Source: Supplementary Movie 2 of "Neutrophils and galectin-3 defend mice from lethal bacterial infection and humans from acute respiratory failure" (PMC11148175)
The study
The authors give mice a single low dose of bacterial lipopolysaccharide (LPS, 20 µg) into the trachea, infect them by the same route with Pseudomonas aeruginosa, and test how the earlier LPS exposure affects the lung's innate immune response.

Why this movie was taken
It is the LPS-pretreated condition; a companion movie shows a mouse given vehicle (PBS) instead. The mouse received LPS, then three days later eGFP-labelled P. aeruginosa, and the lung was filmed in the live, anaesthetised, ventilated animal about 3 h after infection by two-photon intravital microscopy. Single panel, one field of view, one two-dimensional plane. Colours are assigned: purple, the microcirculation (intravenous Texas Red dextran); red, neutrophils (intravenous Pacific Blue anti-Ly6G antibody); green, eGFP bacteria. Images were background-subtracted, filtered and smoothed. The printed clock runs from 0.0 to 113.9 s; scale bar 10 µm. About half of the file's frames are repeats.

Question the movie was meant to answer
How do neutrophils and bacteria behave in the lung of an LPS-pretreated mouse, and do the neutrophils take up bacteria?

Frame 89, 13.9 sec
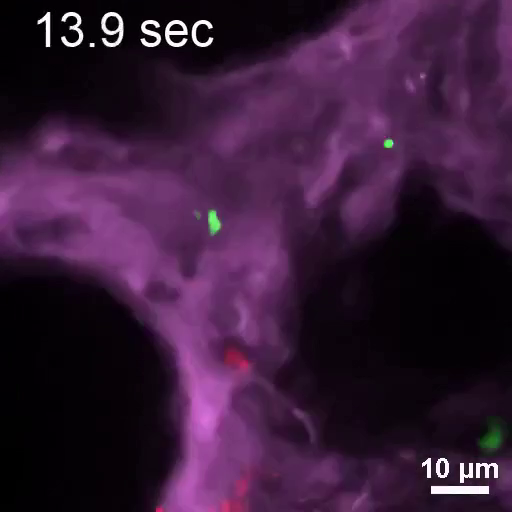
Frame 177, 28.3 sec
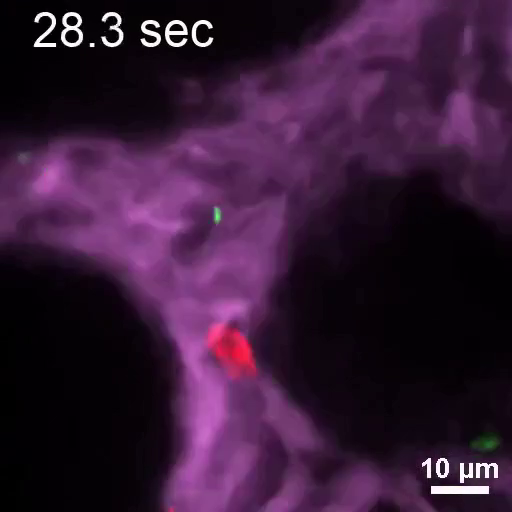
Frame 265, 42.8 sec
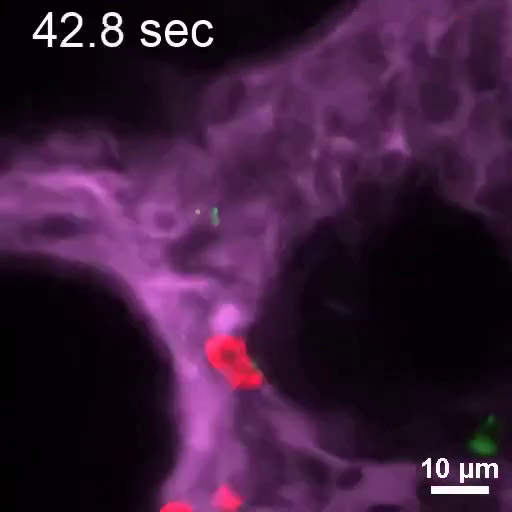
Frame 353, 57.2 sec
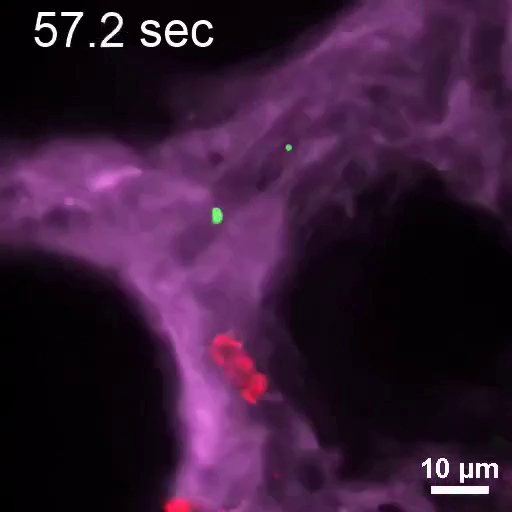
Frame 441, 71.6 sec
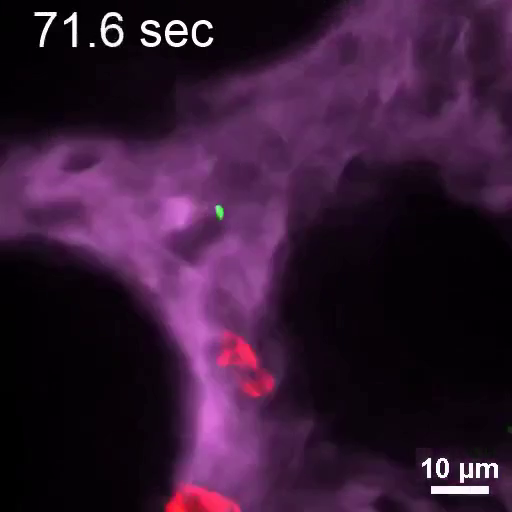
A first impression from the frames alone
Ly6G label is already on the bacterial body when the crawling neutrophil is still 5–8 µm away. Seen: a small Ly6G-labelled spot appears at 19.2 s (frame 120, mixed with eGFP) about 8 µm beyond the neutrophil's lower end, at 42.1 s (frame 260) about 5 µm beyond it, and at 58.2 s (frame 359) over eGFP. All three sit at the site of the eGFP body seen at 15.9 and 32.3 s. The notes date first contact to 73.9–84 s. Inference: the central cell may already have had a thin or out-of-plane process on the bacteria and then pulled its body up to it. Alternatively, a neighbouring neutrophil may have been there, or an earlier one may have left membrane or extracellular-trap material. If so, the bacteria were touched well before the body arrived, and 'approach then contact' becomes 'contact, then the body follows'. A real spot is likely because its position repeats; its origin is unknown.

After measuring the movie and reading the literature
Neutrophil-channel signal on bacteria before the cell arrives
In one living mouse lung, small patches in the neutrophil colour channel repeatedly sit on one clump of bacteria while the nearest crawling neutrophil is still micrometres away, but similar patches occur on green objects in the untreated-control movie, and the film cannot show whether they are neutrophil material.

What is missing comes first. No unprocessed channel, antibody control, z-stack or DNA label is available, so the identity of the signal cannot be tested, and the one other movie speaks partly against the reading.

The film shows a lung capillary junction where a neutrophil moves toward a clump of fluorescent bacteria and eventually covers it. The reader saw neutrophil label on the clump before arrival. A red-channel signal is indeed there. Before 70 s, red unconnected to the central cell lay within 3 µm of the clump in 19 of 215 frames, including 15 of the 70 in which the clump was visible. The cell's outline came within 1 µm in 0 of 35 frames before 45 s and in 22 of 24 after 100 s.

The signal is local within this movie. In the same 70 frames an equally bright bacterial pair showed it twice and 384 of 395 tissue windows never did. At matched green brightness the clump had it in 6 of 19 frames against 3 of 85. It does not simply scale with eGFP: four hits have little green. Yet red and green do correlate across frames (rho 0.48).

The vehicle movie weakens the biological reading. There, with no matching approach, small red puncta also lie on green objects, 44 of 581 against 2 to 15 after shifting, and many of those objects are long curved lines. Since the red channel records 450 nm light after bleed-through subtraction, blue emission or imperfect subtraction is about as likely as neutrophil material. Shed neutrophil material is a third possibility.

If the signal is neutrophil material, its owner is unknown. No bridge to the central cell appeared in any of 19 frames, red falls nearly to zero on both sides of the clump, and the lower neutrophil is equally visible with and without it. "Contact, then the body follows" is therefore an untested idea about one clump in one mouse.

The paper does not report the signal. Fig. 5a shows a green clump early and yellow later; Fig. 5b and 5d show late colocalisation and its pooled score; Supplementary Fig. 6 has no images. Because phagocytosis is defined as colocalisation, small red-on-green spots without an engulfing cell could enter the score, in either treatment; how much was not measured.

The nearest opened work shows neutrophil threads tethering bacteria in vitro; shed trails and anuclear neutrophil pieces with P. aeruginosa in inflamed lung are also described. What would be new, contact ahead of the cell body in live lung, is not established here.

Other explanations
1. Blue emission of bacteria or structures (such as pyoverdine), or imperfect channel subtraction. About 35%. For: 450/20 nm detector and bleed-through subtraction; red on green in the vehicle movie; positive red-green correlation; three of the 12 brightest-green site frames have raised red (147: 90, 427: 78, 235: 45). Against: nine of those 12 have red only 13-42; equally bright upper pair rarely shows it; frames 25, 121, 261 and 335 are red with green below 50.
2. Detached Ly6G-positive material (trail, vesicle, cytoplast, trap-bound membrane or antibody sticking to bacteria). About 20%. For: small isolated island; would also fit vehicle puncta. Against: no DNA, elastase or membrane label.
3. Passing labelled fragments or cells. About 7%. Against: 384 of 395 tissue windows empty in the same frames.
4. Compression, colour blur or filtering alone. About 3%. Against: isolated strong spots at 121 and 261.
The reader's specific story, central cell touched first and its body followed, is contained in the best explanation at about 12%: 0 of 19 bridges, and no offset of red toward that cell (mean +0.25 µm away in y, n=15).

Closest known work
Nearest: PMC3736131 (opened): human neutrophils in vitro extend cytonemes that tether bacteria and reel them in. Same: contact ahead of the body. Differs: visible threads, and bacteria are pulled to the cell. Left as new would be contact ahead of the body in live lung, which this movie does not establish.
PMC13419584 (opened; later preprint): LPS-inflamed mouse lung with GFP P. aeruginosa; anuclear cytoplasts associate with bacteria more than nucleated neutrophils (20.5% versus 7.5%); continuous motile bodies, not small spots.
PMC7806483 (opened): shed neutrophil trails with antibacterial activity; not shown on lung bacteria.
PMC8089477 (opened): cites lung neutrophils crawling to E. coli already caught by endothelium; no early marker in the passages read.
Not opened, abstract or opening only: PMC7014225 (cytonemes versus traps), PMC13105093 (cytoplasts after vital NETosis).

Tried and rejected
Tests needed but impossible here: raw unsubtracted channels; unstained or isotype-antibody control for 450 nm emission; z-stack for a link; DNA, elastase or membrane label.
Rejected or unsupported: bleed-through simply proportional to eGFP (green-matched comparison and red-only frames); in-plane bridge (0 of 19); spill from the lower neutrophil (profile gap, no co-variation); red puncta everywhere (384 of 395 windows empty); dependence on one threshold (site above the upper pair at 30-80, though at 30 the pair also reaches 19 frames against 29); increasing hits as the cell nears (1/6, 4/16, 6/16, 6/20, 2/12 of body-visible frames; no trend).
Changed on checking: I first called the vehicle movie uninformative. A shift test shows it has small red puncta on green above chance, and larger red objects too (28 of 375; shifted 1-21), so I lowered the neutrophil reading.
Side note: a smaller green body on the central cell's flank is already touching and partly yellow at frame 355, about 58 s, so 73.9 s is not that cell's first apparent bacterial contact.

